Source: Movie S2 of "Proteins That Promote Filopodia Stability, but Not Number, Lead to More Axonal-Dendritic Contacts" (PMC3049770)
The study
The authors express different proteins in cultured hippocampal neurons from embryonic rats and film dendritic filopodia (thin, headless protrusions) to ask how their number and motility relate to contacts with axons and to synapse formation.

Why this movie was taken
It is part of the basic description of control neurons, expressing GFP without any of the test proteins. Two sets of neurons carry different fluorescent fills: GFP (green) shows the cell whose dendrite and filopodia are followed, and DsRed (red) shows axons of another cell. Neither colour reports synapses or activity. Single panel, both colours merged; live widefield imaging with a 63x objective in a single focal plane at 37°C, one image per minute. The printed clock runs from 2 to 48 min. White arrowheads were added by the authors; the caption does not explain them. No scale bar is visible, and the age of this culture is not stated.

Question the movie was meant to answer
How do the green dendritic filopodia behave over time in relation to the red axons?

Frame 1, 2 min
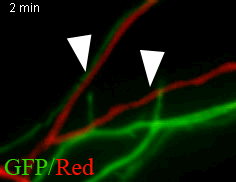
A dendrite of a GFP-filled hippocampal neuron lies among DsRed-filled axons of another cell and has sent out two thin filopodia toward them, which may be sampling these potential presynaptic partners. In other work on cultured neurons, actin polymerization at the tip extends such filopodia while myosin II near the base drives retrograde flow that draws them back (PMC9998662), so they can extend, sway or retract within minutes. Contact with an axon, through adhesion molecules and local calcium signals, can stabilize some of them, and a few mature into spines or synapses. The movie asks whether filopodia in a control neuron keep moving or settle once they meet an axon.

At 2 min the two filopodia stand in different relations to the axons. One rises from the dendrite where it runs along the lower DsRed branch, and its slightly brighter tip ends free in the gap, short of the upper branch. The other reaches the lower branch and its faint tip extends just past it, so it may already be touching; overlap in one widefield plane cannot prove adhesion, and neither fill reports a synapse. A short spur points the other way, toward a neighbouring GFP branch, so outgrowth is not aimed only at axons. A fainter GFP process follows the upper DsRed branch, probably a thin neurite, possibly an axon. Motility cannot be judged yet.

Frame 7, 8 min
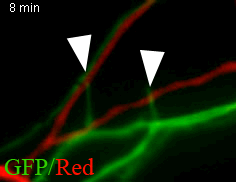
Both filopodia are actively probing the axons, but with different outcomes. The one nearer the axonal branch point lengthens across the gap, reaches the upper DsRed axon by about 4 min, slips back to its near edge at 5 min, and spans to it again by 7-8 min. Net actin assembly at its tip probably drove the extension; the small slip means assembly and withdrawal are still trading places at the axon. Adhesion could be holding it there, though this is too short to call it stable. GFP just beyond the axon may be its tip or the neurite running alongside.

The second filopodium loses its first crossing within a minute: it shortens and leans toward the axonal branch point, bends and hovers at the near edge of the lower axon, then crosses it again by 8 min at a new site. So its overlap at 2 min was not a lasting attachment at that site. This switching suggests a shifting balance between tip assembly and retrograde flow, with pivoting at the base, although movement out of focus could exaggerate the shortening.

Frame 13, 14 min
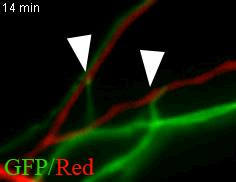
Both filopodia draw back from their axons and then return, but one withdrawal shows a sign of real attachment. The filopodium nearer the branch point retreats into the gap by 10-11 min, then regrows along nearly the same path to overlap the upper axon again at 13-14 min. As it retreats, a thin DsRed strand leaves the axon and ends on its tip: it forms at 9-10 min, reaches farthest at 11 min, follows the tip back at 12 min and is gone at 13 min. GFP bleed-through is unlikely, because the equally bright shaft carries no DsRed. The tip was therefore probably stuck to axonal membrane and pulled out a short tether; an axonal protrusion meeting the tip could look the same. Either way, shortening here need not mean loss of contact.

The second drops back to the near edge of the lower axon within a minute and lingers there. By 12 min it bends along the axon, away from the branch point, shortens at 13 min and extends along it again at 14 min. No DsRed follows it back. Its repeated path suggests the axon surface guides the growing tip, perhaps through weak, reversible adhesion. Its shaft is also brighter by 13-14 min, probably from added cytoplasm, although the focal plane is starting to drift; this is not evidence of spine formation.

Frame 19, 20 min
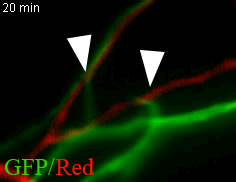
Both filopodia stay close to their axons but keep remodelling there, so contact has not made them static. The second one reverses its direction along the lower axon, apparently by branching. At 15 min it loses its distal stretch while its base swells, probably a brief, actin-driven widening, and by 17 min the swelling is gone. At 18 min its tip is split along the axon in opposite directions. The arm pointing away from the branch point is then lost, while the arm pointing toward it persists and lengthens by 20 min. Actin assembly probably shifted to the new arm as the old one retracted.

The filopodium nearer the branch point slides back to the near edge of the upper axon at 16 min with DsRed again over its tip, which fits continued attachment, then pushes in once more. A thickening in its outer shaft reaches the axon at 18 min and disperses by 19 min, perhaps cytoplasm moving outward as the tip spreads along the axon. From 19 min GFP runs along that axon beyond the contact site, away from the branch point, in line with the filopodium, though the neighbouring neurite could contribute. The swelling was too brief to be called a spine head. The dendrite is slowly drifting out of focus, so fine tips are becoming harder to follow.

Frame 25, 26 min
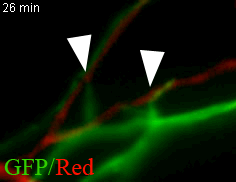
Both filopodia again appear to give up their axon contacts and rebuild them, so about 20 minutes of repeated encounters have still not settled them.

The second filopodium reverses once more along the lower axon. Its arm toward the branch point persists at 21 min but is gone by 22 min, leaving a short, broad stump at the axon's near edge. A new tip leans away from the branch point at 23-24 min, crosses the axon at 25 min, then runs along it in that direction by 26 min. The dendrite has by now blurred to about twice the width it had at the start, so the broad base is largely defocus and cannot be taken as a swelling; faint GFP on its side toward the branch point could be a second, weaker arm.

The filopodium nearer the branch point loses its overlap along the upper axon by 23 min, supporting the idea that its tip had spread there. A small tip lingers at the edge, then at 25 min only a short, diffuse column is left in the gap. By 26 min the column stretches back toward the axon, though renewed contact is uncertain. The change is large enough that retraction is likely, but a thin tip could have slipped out of the focal plane, so this is weak evidence about adhesion.

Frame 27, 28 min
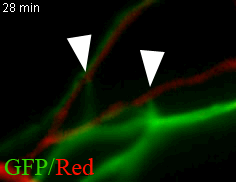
The second filopodium reverses again along the lower axon and then loses its main contact, so having a tip spread along an axon still does not hold it there. The long arm pointing away from the branch point is gone by 27 min, replaced by a short tip overlapping the axon in the opposite direction. By 28 min that tip is lost too, leaving a stump at the axon's near edge. GFP now also overlaps the axon farther toward the branch point; it may be the weak second arm suspected at 26 min, but its link to the base is too faint to confirm. If so, the switch may be a shift between two arms. The base looks swollen at 27 min, but the dendrite is at its most blurred here, so its true shape and any actin-driven widening cannot be read.

The filopodium nearer the branch point still points toward the upper axon, but as a dim, diffuse column. Defocus alone could produce this, so neither thinning nor loss of contact can be inferred.

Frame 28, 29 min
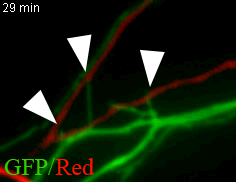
The second filopodium is sampling the lower axon with two arms at once, which becomes clear as the dendrite returns to sharp focus. One rises from the shared base to the axon, while the other runs toward the branch point, meets the axon there and extends just past it. This links the faint GFP suspected at 26 and 28 min to the base, so some apparent reversals may have been shifts between coexisting arms rather than complete rebuilding. The broad stump has resolved into these two thin arms, so the neuron did not need a large veil there.

A third, very short protrusion now stands where the dendrite bends beside the axonal branch point, its tip in the gap short of the upper axon. The bend was smooth in the sharp early frames, so this is probably a new filopodium pushed out by local actin assembly at some time during the blurred stretch.

The filopodium nearer the branch point spans to the upper axon as a thin, straight shaft, so it outlasted the blurred period. Whether its tip adheres is still unresolved.

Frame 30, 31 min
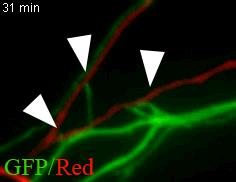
The dendrite is still extending and withdrawing filopodia within a minute, even where they cross axons. By 30 min the second filopodium's upright arm grows across the lower axon and well beyond it, bending toward the branch point in open space, so it can leave the axon surface that seemed to guide it. By 31 min that whole outer stretch is gone, the arm arcs back along the axon's near edge toward the branch point, and its base has widened into a bright wedge. This swelling is in sharp focus, so it is real; it may be cytoplasm drawn back from the lost stretch or a brief actin-rich widening. The other arm shortens meanwhile, losing its crossing, and both tips end close together at the axon. Actin assembly probably drove the burst, and fast disassembly with retrograde flow the collapse.

The filopodium nearer the branch point drops short of the upper axon at 30 min, then returns at 31 min with its outer shaft bent toward it. The bend may mean the tip is catching on the axon, but the loss a minute earlier argues against firm adhesion at 29 min.

The third, short protrusion stays at the dendrite's bend, slightly shorter and dimmer by 31 min, and has not yet reached an axon.

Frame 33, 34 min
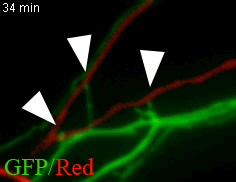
The second filopodium is pulling in both arms, ending its close run along the lower axon. The upright arm's hook shortens by 32 min, and by 33-34 min the arm is a short, straight shaft ending at the axon's near edge. The other arm shrinks into the gap with a small forked tip. The straightening suggests the hooked tip let go and net actin disassembly then withdrew it, so even two arms meeting the axon together did not anchor this filopodium.

The filopodium nearer the branch point instead reaches the upper axon throughout. Its bent shaft carries a small bead at 32 min and is straight again at 33 min. The bead is probably a passing packet of cytoplasm or membrane, and the straightening may reflect tension on a held tip, but three minutes is too short to call the contact stable. On the far side of that axon, the GFP neurite changes course from 32 min: just beside the contact site, toward the branch point, it bows away from the axon into a shoulder. The cause cannot be seen.

The third protrusion shortens further, to a nub at 33 min, then thickens and brightens at 34 min where it overlaps the edge of the lower axon. Local actin assembly or added cytoplasm could do this; the overlap does not show a synapse.

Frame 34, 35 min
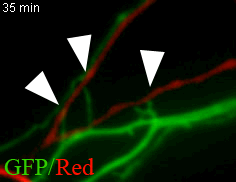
The dendrite turns the short protrusion at its bend into a full-length filopodium: within one minute it crosses the gap beside the axonal branch point and reaches the upper axon. The compact GFP nub seen there at 34 min is gone. In its place a thin shaft rises to the axon, where GFP and DsRed overlap. The nub was therefore probably a site of local actin assembly and pooled cytoplasm that then pushed outward, the protrusion having waited there for at least five minutes first. A filopodium swinging into focus could look similar, but the focus does not change in this minute; the overlap shows an encounter, not adhesion.

The neighbouring filopodium still reaches the upper axon, but its straight shaft now bows, with its outer part leaning toward the branch point. If its tip was under tension at 34 min, that has eased; the tip may be slipping along the axon while the base stays put. The GFP neurite keeps its shoulder opposite this tip.

The second filopodium barely changes: its upright arm stays at the lower axon's near edge and its side arm remains short, a pause after withdrawal.

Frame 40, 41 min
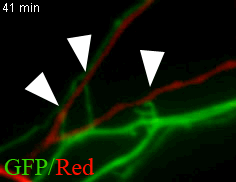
The three filopodia now keep closer company with their axons, remodelling their shafts more than losing their reach. The new one from the dendrite's bend still spans to the upper axon after six minutes, and its neighbour also reaches that axon or its edge throughout. The neighbour's shaft straightens, bows at 39-40 min and straightens again, so any tension on it is intermittent. A bead beside the axon at 38 min lies closer to the dendrite at 39 min and then disperses, probably membrane or cytoplasm drawn inward with retrograde actin flow.

The second filopodium resumes growth: its upright arm meets the lower axon's edge at 36 min, then hooks toward the branch point and keeps that direction through 41 min, while its side arms form short, shifting prongs. Its base swells at 36 and 40 min, but the hook survives the second swelling, so swelling does not always mean reversal.

The neuron is also active away from these contacts. On the side facing away from the axons, a short spur arches to the neighbouring GFP branch near the fork at 39-40 min and is free again at 41 min. In the GFP neurite along the upper axon, a bright bead moves toward the contact site until about 40 min and then back, probably transported cargo or a mobile varicosity.

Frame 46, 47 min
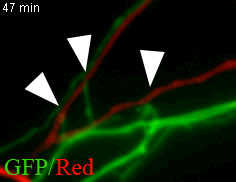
The dendrite also sends filopodia toward its own cell, and the branch it meets changes shape there. The spur facing away from the axons bridges to the neighbouring GFP branch at 42 min, farther from the fork than before, shifts toward the fork by 45 min and is gone by 47 min. Where it lands, the branch brightens and its smooth curve becomes a corner that points away from the bridge. The part near the fork hardly moves, and the corner is most pronounced at 46-47 min, after the bridge has left that site. A pull toward the dendrite therefore does not explain it well; local swelling or a small outgrowth from the branch, perhaps set off by the encounter, fits better, though timing alone cannot show cause.

The second filopodium keeps its upright tip near the lower axon until 45 min, then becomes a broad, diffuse fan ending just short of it. This may be an actin-rich veil, not a spine head. The filopodium nearer the branch point still reaches the upper axon, with a bead now near its base. The one from the bend is dimmer but still traceable after twelve minutes, so these two are the more persistent contacts.

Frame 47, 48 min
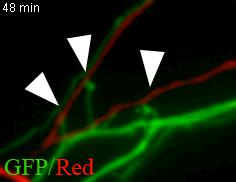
The dendrite is still reshaping its filopodia as the movie ends. The corner in the neighbouring GFP branch flattens within a minute and most of the smooth curve returns, though the branch stays a little displaced and brighter than before the spur met it. Such fast recovery fits a small bulge or outgrowth being withdrawn; release of an attachment to the dish is also possible.

The filopodium nearer the branch point now carries a round swelling beside the upper axon, while the bead near its base is gone. Cytoplasm or membrane may have moved outward, or the swelling may have formed locally. It resembles a spine head, but earlier swellings dispersed within minutes. The second filopodium's fan gathers into compact spots just short of the lower axon. Between these two, a protrusion that was only a faint patch a minute ago now reaches that axon from the dendrite, so new probing continues.

The filopodium from the bend remains dimly traceable. Over 46 minutes, filopodia have followed, left and revisited axons, and two have kept their reach for ten minutes or more, without becoming static; synapse formation remains untested.

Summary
Dendritic filopodia sample nearby axons by repeated extension and withdrawal. In other work, actin polymerization at the tip drives growth, myosin-II-dependent retrograde flow opposes it (PMC9998662), and adhesion can slow withdrawal. The fills here show only shape.

At 2 min the GFP dendrite has two filopodia near the axons. The one nearer the axonal branch point reaches the upper DsRed axon by about 4 min and withdraws at 10-11 min with a DsRed strand on its tip. It then returns and withdraws several times before keeping its reach after 31 min. The second crosses the lower axon, loses that crossing within a minute, then extends along the axon in alternating directions. By 29 min it has two arms; one overshoots the axon at 30 min and collapses by 31 min. The view drifts out of focus from about 14 to 28 min and is sharp again at 29 min, so losses and swellings near the end of that stretch are less certain.

A third filopodium, a short protrusion from 29 min, spans from the dendrite's bend to the upper axon at 35 min and remains traceable, though dim, to 48 min. By then the first carries a round swelling beside its axon, and the second ends in compact spots short of the lower one.

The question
The filopodia repeatedly encounter axons, follow their surfaces, let go and return, and they keep remodelling during apparent contact. The second shows this best: its overlap differs at 2, 20, 29, 35 and 48 min. The other two became more persistent: the first kept its reach from 31 min, and the third from 35 min. An encounter can therefore be followed by either loss or longer association. The study's companion control films show the same range: one filopodium touches its axon only now and then, another keeps its tip there in frames spread over 50 min. Filopodia in earlier hippocampal work lasted about 10 min (PMC5476769), so the first two here, present for 46 min despite remodelling, are long-lived.

The movie answers the question partly. Motility near axons is clear, but overlap in one focal plane cannot prove contact, defocus can mimic retraction, and three filopodia without axon-free controls cannot show that axons change motility. Synapse formation is untested.

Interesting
1. A thin DsRed strand joins the first filopodium's tip as it withdraws from the upper axon (9-12 min), and DsRed lies over the tip again at 16 min. The tip may have pulled out axonal membrane, so some "lost" contacts may have stayed attached. Confidence is moderate that the strand is real and low to moderate for a tether, because an axonal protrusion could look the same. A membrane label on the axon, imaged every few seconds, could test this.

2. A GFP branch brightens and forms a corner where a spur from the dendrite bridges to it (42 min). The corner points away from the bridge, grows after the bridge has moved on, and mostly flattens at 48 min. Contact may set off local outgrowth in the branch. Confidence is low, from one event. Faster volumetric imaging with an actin label could test it.

3. The GFP neurite beside the upper axon bows away from that axon from 32 min, next to the first filopodium's contact, and keeps this shoulder to the end, the same period in which the filopodium keeps its reach. The two may be mechanically linked across the axon. Confidence is moderate for the shape change and low for a link. Confocal stacks or electron microscopy of the same site could show whether they touch.

4. The second filopodium's base swells at 15, 31, 36 and 40 min, often near a change of direction, although not at 40 min. These may be small actin-rich veils that launch new arms. Confidence is low to moderate for the association, because an apparent swelling at 27 min falls in the blurred stretch, and low for the mechanism. LifeAct imaging with Arp2/3 inhibition could test it.

